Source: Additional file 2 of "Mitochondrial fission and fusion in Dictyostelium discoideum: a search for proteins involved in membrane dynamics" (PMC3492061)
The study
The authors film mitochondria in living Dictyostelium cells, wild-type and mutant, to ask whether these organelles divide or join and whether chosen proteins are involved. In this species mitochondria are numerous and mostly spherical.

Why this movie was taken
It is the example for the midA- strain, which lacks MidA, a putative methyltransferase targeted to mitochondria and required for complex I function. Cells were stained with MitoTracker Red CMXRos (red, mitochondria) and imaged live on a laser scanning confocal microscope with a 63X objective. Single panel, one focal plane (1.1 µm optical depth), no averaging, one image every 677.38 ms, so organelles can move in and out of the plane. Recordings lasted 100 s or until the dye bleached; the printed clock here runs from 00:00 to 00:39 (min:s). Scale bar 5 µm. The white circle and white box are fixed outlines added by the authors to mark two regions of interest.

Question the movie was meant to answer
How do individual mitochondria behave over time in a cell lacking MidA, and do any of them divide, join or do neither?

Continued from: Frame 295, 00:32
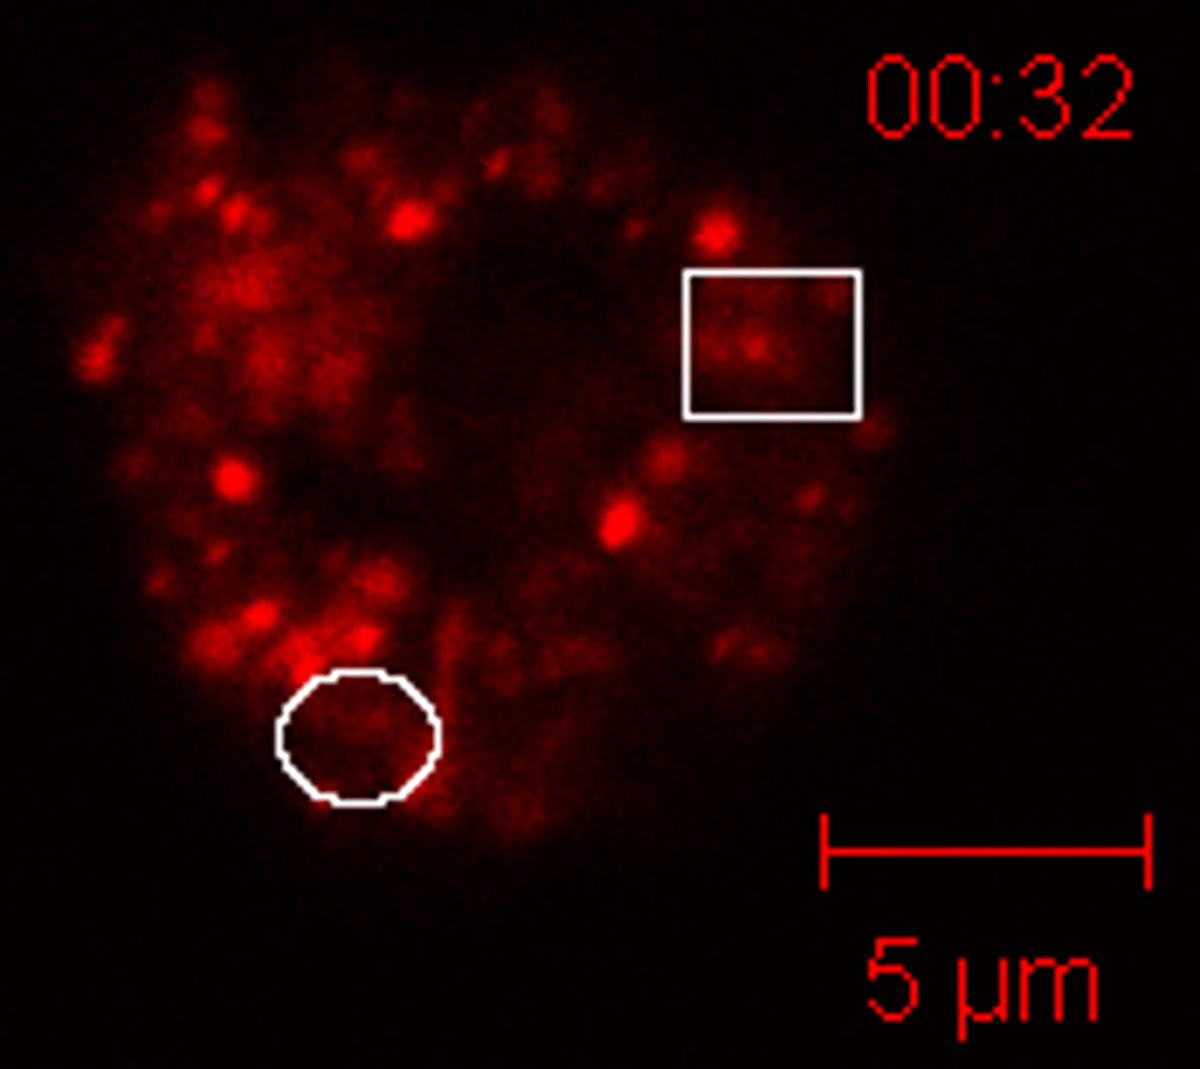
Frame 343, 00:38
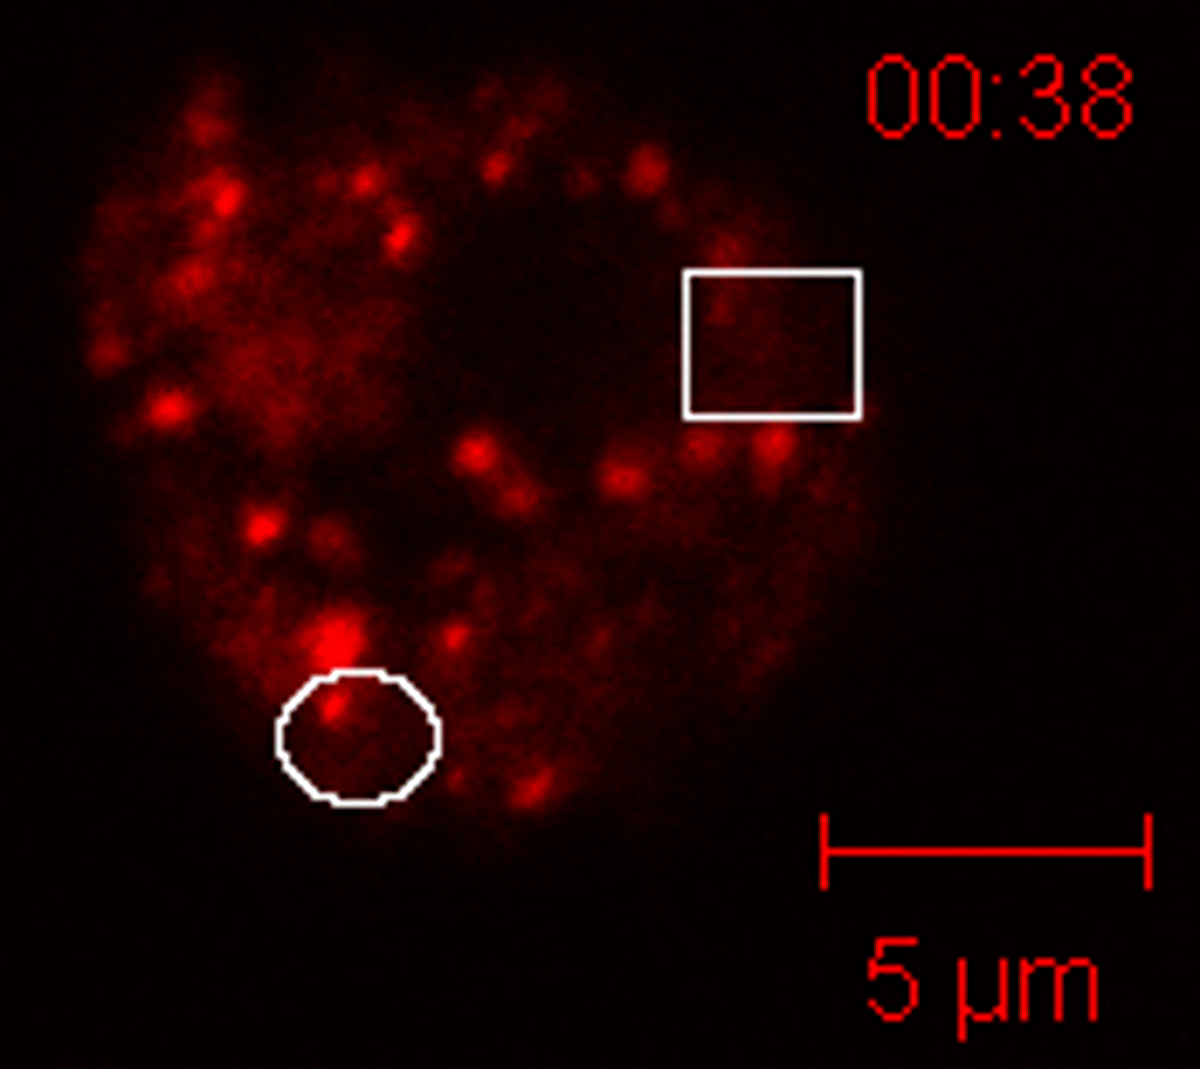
The MidA-deficient cell still moves its mitochondria and offers one more division candidate. Below the box, the bright mitochondrion turns from oval to two-lobed, then one imaging step later two bodies stand about 1 µm apart. The bright one looks smaller, as a daughter would, but the two-lobed stage already carries about a third more signal than the oval, and the dimmer body fades in the next step. A neighbour crossing the plane therefore fits better than fission. Nearer the centre, a faint elongated haze sharpens into two touching lobes; they probably rose into focus together.

Above the circle, crowded mitochondria give way to one crescent, which shortens progressively into a round body. Joining is possible, though saturation, or an elongated mitochondrion tilting end-on, could look the same. The thin strand beside the circle swings aside and is lost by about 00:36, having shown no beading or division.

The box empties because its mitochondrion travels about 1.5 µm and exits toward the pair below, staying single. Another creeps about 1.4 µm along the cell edge, slower than earlier runs. One enters the circle without dividing. Near the movie's end, transport and contact are clear; division and fusion remain undemonstrated.

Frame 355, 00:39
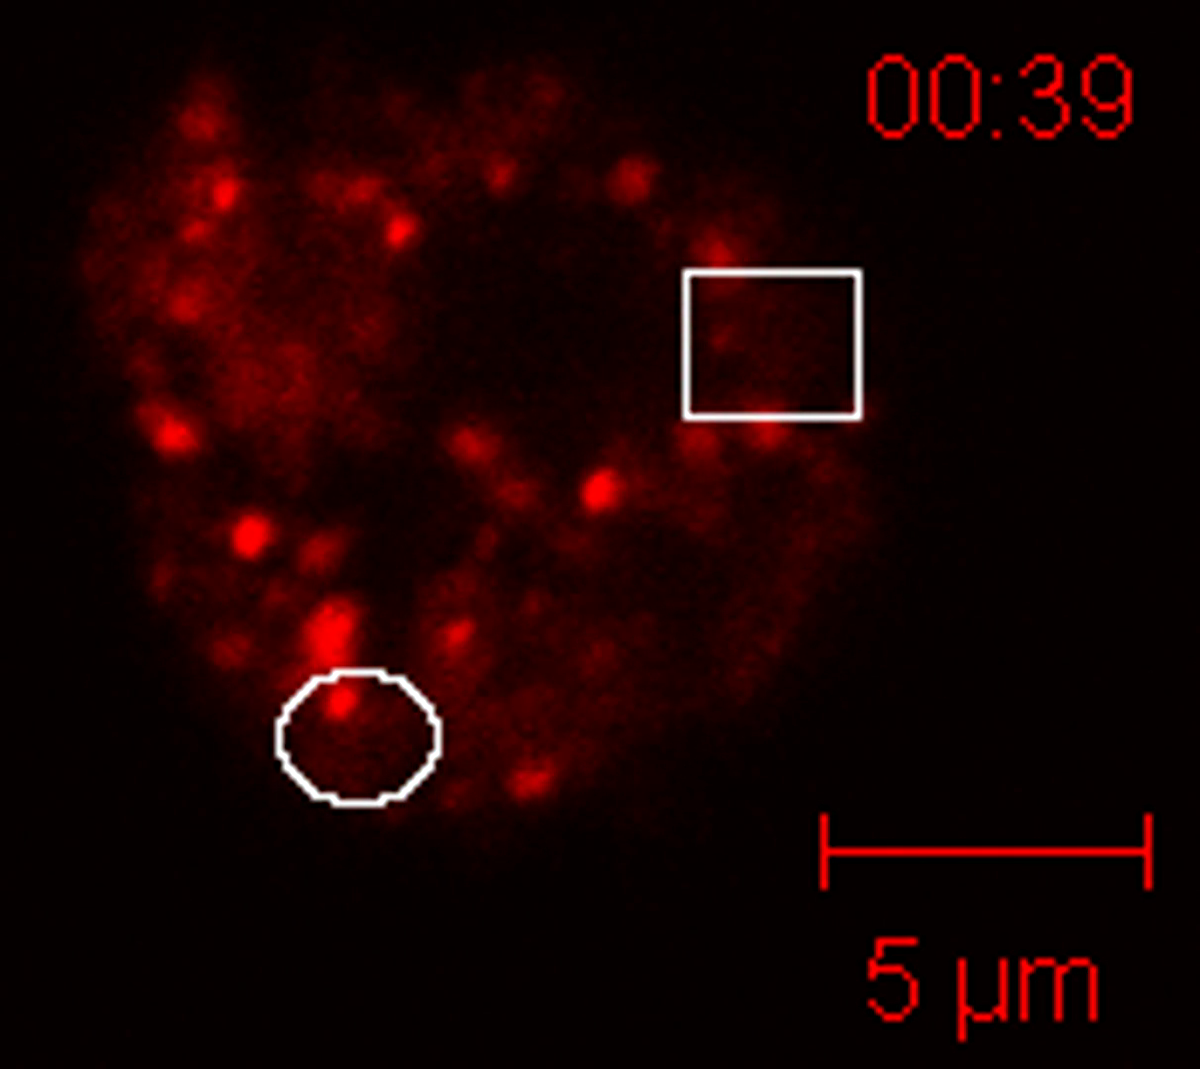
The MidA-deficient cell ends the movie still shifting its mitochondria, but by only about 0.1–0.4 µm, with no clear division or joining. Toward the blunt side, a bright mitochondrion and its dimmer neighbour move about 0.25 µm together, keeping roughly 1.1 µm between them. Shared local flow explains this without a physical link. The central two-lobed body dims at both ends while its spacing stays near 0.9 µm, so it probably left focus as a unit; whether it is a touching pair or one constricted organelle stays open.

Near it, a mitochondrion with a dim centre becomes compact and bright, probably by tilting or entering focus. At the blunt side, a mitochondrion's faint tail becomes a separate small spot, a weak division candidate that a neighbour coming into focus would mimic. The rounded body above the circle has not split, and the circle's mitochondrion barely moves.

Loss of MidA thus leaves mitochondria stained and mobile here, but neither fission nor fusion was demonstrated, and how this compares with wild type cannot be judged from this movie.

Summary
This Dictyostelium cell carries its mitochondria as many separate round to oval bodies, not a network. They are stained from 00:00, so they held some membrane potential when loaded despite lacking MidA; how much cannot be judged. Matched mitochondria move on average about 0.2 µm per imaging step (0.3 µm/s), while single ones pause or appear to run much farther: about 1.2 µm in one step (00:11) and 1.6 µm over 2 s (00:20), where swapped identities are a risk. This fits individual transport mixed with cytoplasmic flow and brief tethering; in this species, depolymerising microtubules slows mitochondria (PMC4801864). Mitochondria repeatedly touch and part, as beside the circle (00:05–00:06) and below the box (00:31–00:33). Crowded masses on the blunt side repeatedly open into separate bodies (00:02, 00:08). Many others appear or vanish nearly in place, probably by crossing the focal plane. By 00:39 fewer mitochondria are visible and the mean signal has roughly halved, probably through bleaching and defocus, yet those remaining still move. The cell outline they mark also becomes rounder.

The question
The movie answers partly. It clearly shows that mitochondria lacking MidA move, touch and part, while most stay compact. Their step-to-step motion matches that in the paper's wild-type movie (0.20 and 0.19 µm per step) and exceeds that in its cluA- movie (0.13 µm), one movie each, so MidA loss causes no obvious arrest. Division and joining are suggested but not proven. In the paper's other movies the circle marks a fusion and the box a fission, so the authors probably read this one the same way. In the circle, one oval becomes two lobes (00:14), a gap opens (00:16), then the two close into a rod and become one. That order meets the published counting rule for fusion (PMC4801864), but the single body left carries only what the brighter one had, so loss of focus is at least as likely. In the box, a body gains a separate partner (00:08), and later a compact body opens into two lobes with little change in total signal, parting to about 1 µm (00:14–00:17); this is the best division candidate, lost in haze before the two travel independently. Candidates beside the box (00:06) and below it (00:38) do not conserve signal. The crescent that rounds up (00:38) is another joining candidate.

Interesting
1. The pointed end withdraws by roughly 2 µm, nearly all of it before 00:25. This could be normal retraction or a stress response to light. I am fairly sure of the shape change, unsure of its cause. Test: film a membrane marker at several light doses, in wild type and mutant.

2. A mitochondria-free interior region becomes larger from about 00:24 on. It could be the nucleus or a vacuole coming into plane, or a compartment displacing mitochondria. Confidence is moderate for the region, low for its identity. Test: z-stacks with nuclear and contractile-vacuole markers.

3. A thin, straight strand at least 2 µm long lies beside the circle from 00:30 to 00:35, unlike the round mitochondria around it. It could be a slender tubular mitochondrion or a stained membrane fold. I am sure it is present, not what it is. Test: a matrix-targeted fluorescent protein together with a membrane marker; photoactivating the matrix protein would also reveal any content mixing.

